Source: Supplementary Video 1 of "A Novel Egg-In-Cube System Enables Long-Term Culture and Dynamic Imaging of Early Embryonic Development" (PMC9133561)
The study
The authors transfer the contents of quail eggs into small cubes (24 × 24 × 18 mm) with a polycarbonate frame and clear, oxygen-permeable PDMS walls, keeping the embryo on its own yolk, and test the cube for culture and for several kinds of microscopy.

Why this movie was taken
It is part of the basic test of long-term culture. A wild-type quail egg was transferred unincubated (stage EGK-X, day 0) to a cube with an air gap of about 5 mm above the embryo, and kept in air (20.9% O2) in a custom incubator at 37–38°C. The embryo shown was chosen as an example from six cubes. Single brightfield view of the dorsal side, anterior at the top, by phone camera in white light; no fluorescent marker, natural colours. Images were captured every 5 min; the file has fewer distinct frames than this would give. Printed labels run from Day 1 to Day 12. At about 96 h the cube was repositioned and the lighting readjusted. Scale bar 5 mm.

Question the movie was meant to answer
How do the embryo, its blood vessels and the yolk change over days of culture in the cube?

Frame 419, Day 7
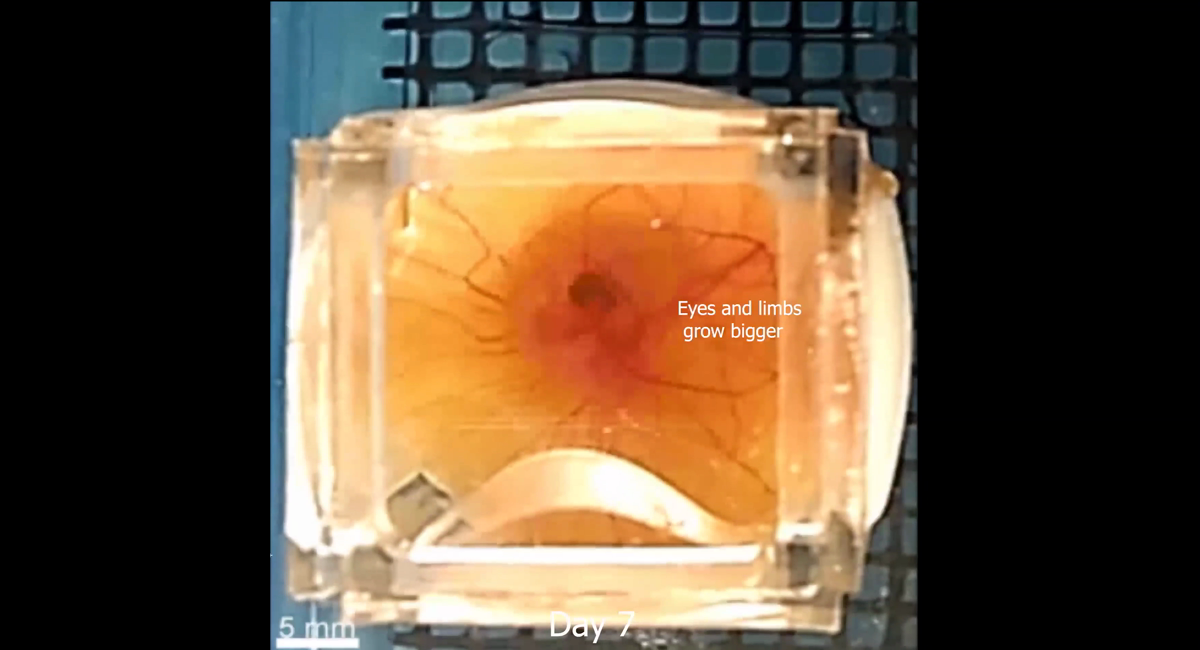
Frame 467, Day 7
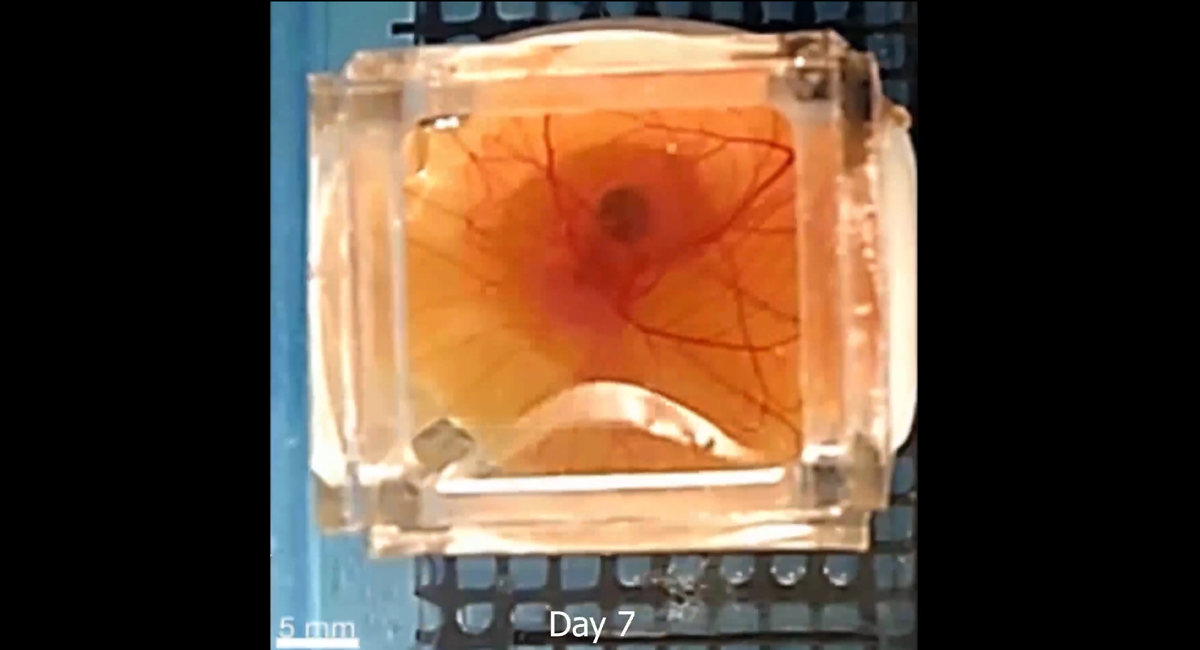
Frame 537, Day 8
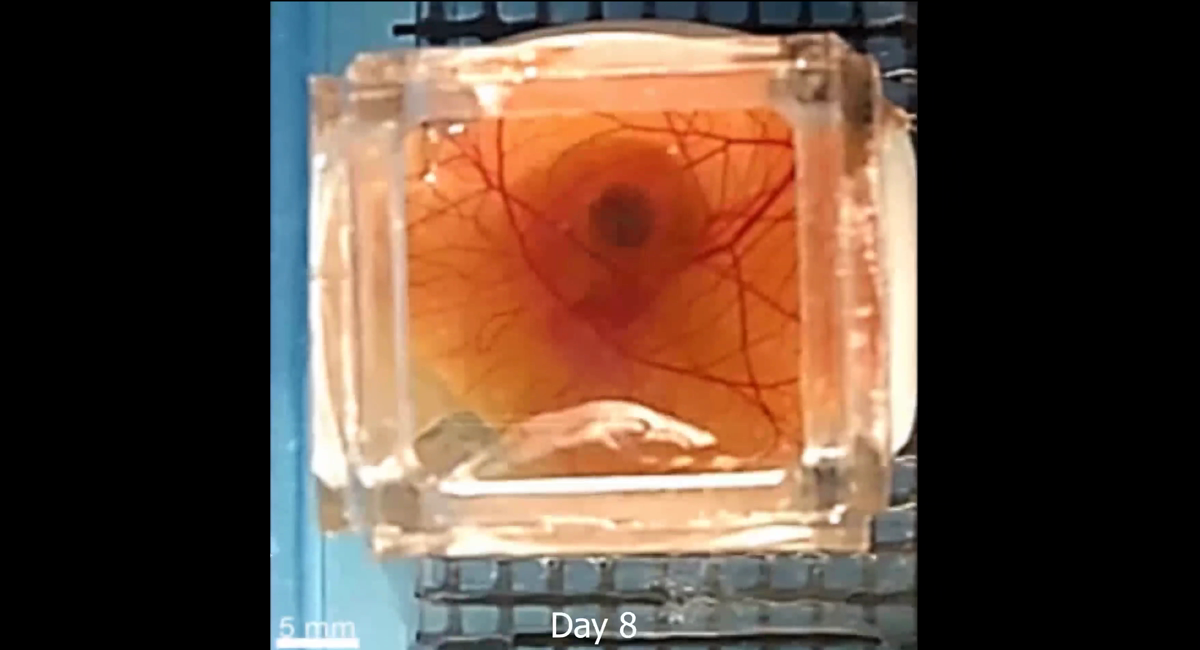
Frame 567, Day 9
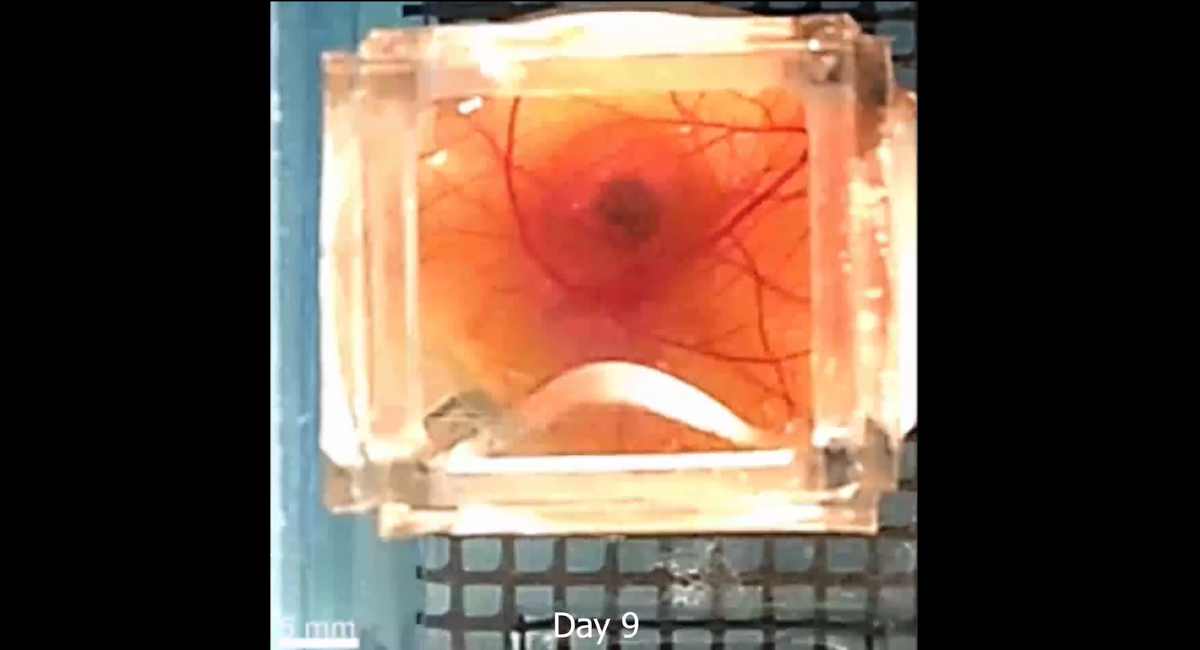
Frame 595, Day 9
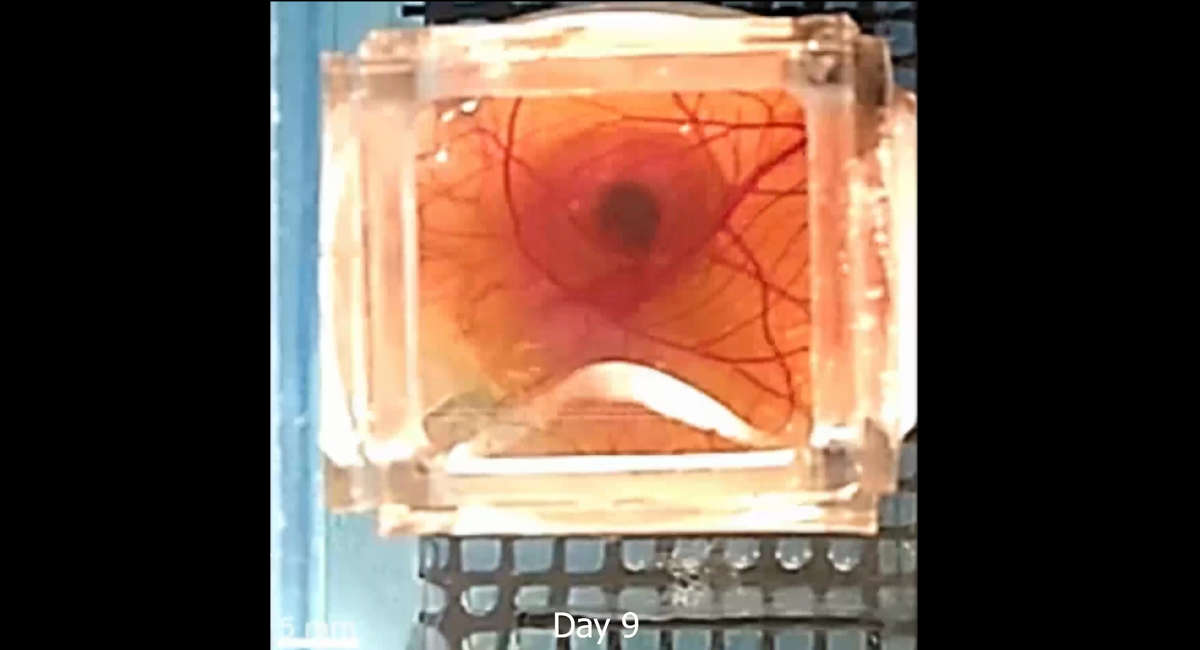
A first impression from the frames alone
New large vessels turn sharply along the flat wall. Seen: two limbs of a new vessel meet in a sharp bend at the wall on Days 6-7. A hooked vessel is also visible near the posterior corner on the same side on Days 7-8, and the anterior bend persists for days. Known: in an egg the chorioallantois spreads along a curved porous shell. Inference: the flat, oxygen-permeable PDMS wall may redirect the growing membrane, or the vessel may continue down the wall out of the focal view, so that a fold in depth looks like a hairpin. Better oxygen supply at the wall could favour vessels there. One limb may instead reuse an old yolk-sac branch.

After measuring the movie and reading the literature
Vessel fork rides out to the frame edge
In one quail embryo grown in a clear box, two sharp bends in large new membrane vessels are real, but both had turned well inside the view before reaching the visible edge, so the movie gives no support for the flat wall having turned them.

The tests that would settle the cause could not be run: there is no side view, no dye, no blocked wall, and only one embryo. What follows concerns where the bends form, not why.

On Days 6-7 a large new vessel on the right of this quail embryo makes a sharp turn near the edge of the cube's window, and it persists, as the first reader saw. It appears between camera shifts, not at one.

The reading that the wall turned it does not hold up. The bend is a fork: three separate limbs are found at 9 of 9 frames tested from 373 to 449, with directions left free, and no bend is resolved at 361-369. The fork also exists before it reaches the edge. It sits 23 pixels (about 1.4 mm by the printed bar) inside the visible edge at frame 373 and reaches 2 pixels by 453, with some jitter. A second vessel, further back, turned about 37 pixels inside while its tip was still about 19 pixels short of the edge (by eye). So 2 of 2 timed bends turned before arrival; a third, at the corner, was not timed. On Days 10-12 the fork returns to view, up to 28 pixels inside, as a rounded loop with a side branch still reaching the wall. It is not merely a trick of projection at the edge.

The anterior limb crosses thin yolk-sac vessels that stay put, so it is probably allantoic. The simplest account, inferred, is a branch point carried outward by growth of the sac and pulled back as the membranes shrink. A fold round the sac's rim may add to the hairpin look.

Evidence about oxygen is mixed and weak. On the right, density at frames 495-699 peaks away from the edge; on the left it is highest in the strip beside the edge, where glare also counts as vessel. Oxygen was not measured. A tight curl away from the left bar and a looped yolk-sac vessel in another embryo show that curls and loops are not special to these bends.

The edge seen is a frame bar, with the PDMS behind it, so an unseen sac margin could have met the wall first. That is the one version of the wall idea left open.

The paper pictures the bend in Figure 1A without comment and says vessels cover the cube's walls. The nearest opened study, PMC4359160, showed vessels spreading on permeable side walls. What remains new is a description of one fork in one embryo.

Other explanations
1. Flat wall mechanically redirects the vessel: about 10%. For: apex sits at the edge for days; one limb follows the wall at 385-433. Against: 2 of 2 timed bends precede arrival at the visible edge, and the anterior one survives withdrawal. Not excluded: earlier contact by an unseen sac margin.
2. Oxygen at PDMS favours vessels there and causes the bends: about 5%. For: published cube work shows growth confined to permeable zones; on the left, ridge density is higher in the strip nearest the edge (0.22 against 0.12, 0.11 at frame 495), and on the right the outer two strips exceed the third at 467-479 (0.18-0.25 against 0.06-0.11). Against: on the right at 495-699 density peaks in the middle strip, not at the edge (0.23, 0.33, 0.23 at 495), and the two sides differ from 38 px inward although both are PDMS. The test is weak: glare and JPEG edges count as ridges, most of all beside the bars. Oxygen was not measured.
3. A fold in depth round the sac rim seen as a hairpin: about 15%. For: single dorsal view; trunk limb fainter than anterior limb at 385-421 (10-19 against 18-34 grey levels). Against: similar width, contrast reversed by 453, loop stays rounded after withdrawal. It can coexist with a fork.
4. Reused yolk-sac branch: about 4%; old branches stay visible and are crossed, but the wallward limb ends near an old branch at 377-397.
5. Reflection or splice: about 1%; a reflection would lie beyond the wall, and onset falls between camera shifts.

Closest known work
Nearest: PMC4359160 (passages opened), chick in a PDMS cube. Same: CAM vessels spread onto flat permeable side walls between days 3 and 7, selectively on permeable zones. Differs: chick, side views, permeability control; vessel diameter and branching not quantified.
PMC5393577 (passages opened): on a plain lateral membrane vessels spread 'without specific orientation'; channels guide them, with negative pressure proposed as crucial.
PMC6303259 (passages opened): CAM in a plastic cup; slow CAM contraction buckles veins, a possible parallel to the late rounding.
What is left as new is only a description: the position over time of one fork in one quail embryo.

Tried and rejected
First junction detector locked on wrong points before frame 415; widened and rerun. That run limited limb directions and forced at least 28 degrees between limbs, so its angles at 361-373 are not evidence; free directions were then used, and the claim of a bend at 28 px (frame 365) was dropped in favour of 23 px (frame 373). Automatic late-apex measure failed and automatic tracing of the posterior vessel failed by following the caption letters; both are read by eye from scaled crops. Density strips are limited by glare. Limb contrast as a depth cue was inconclusive. Searches on allantoic-margin folding and quail CAM in square dishes returned nothing on this point.

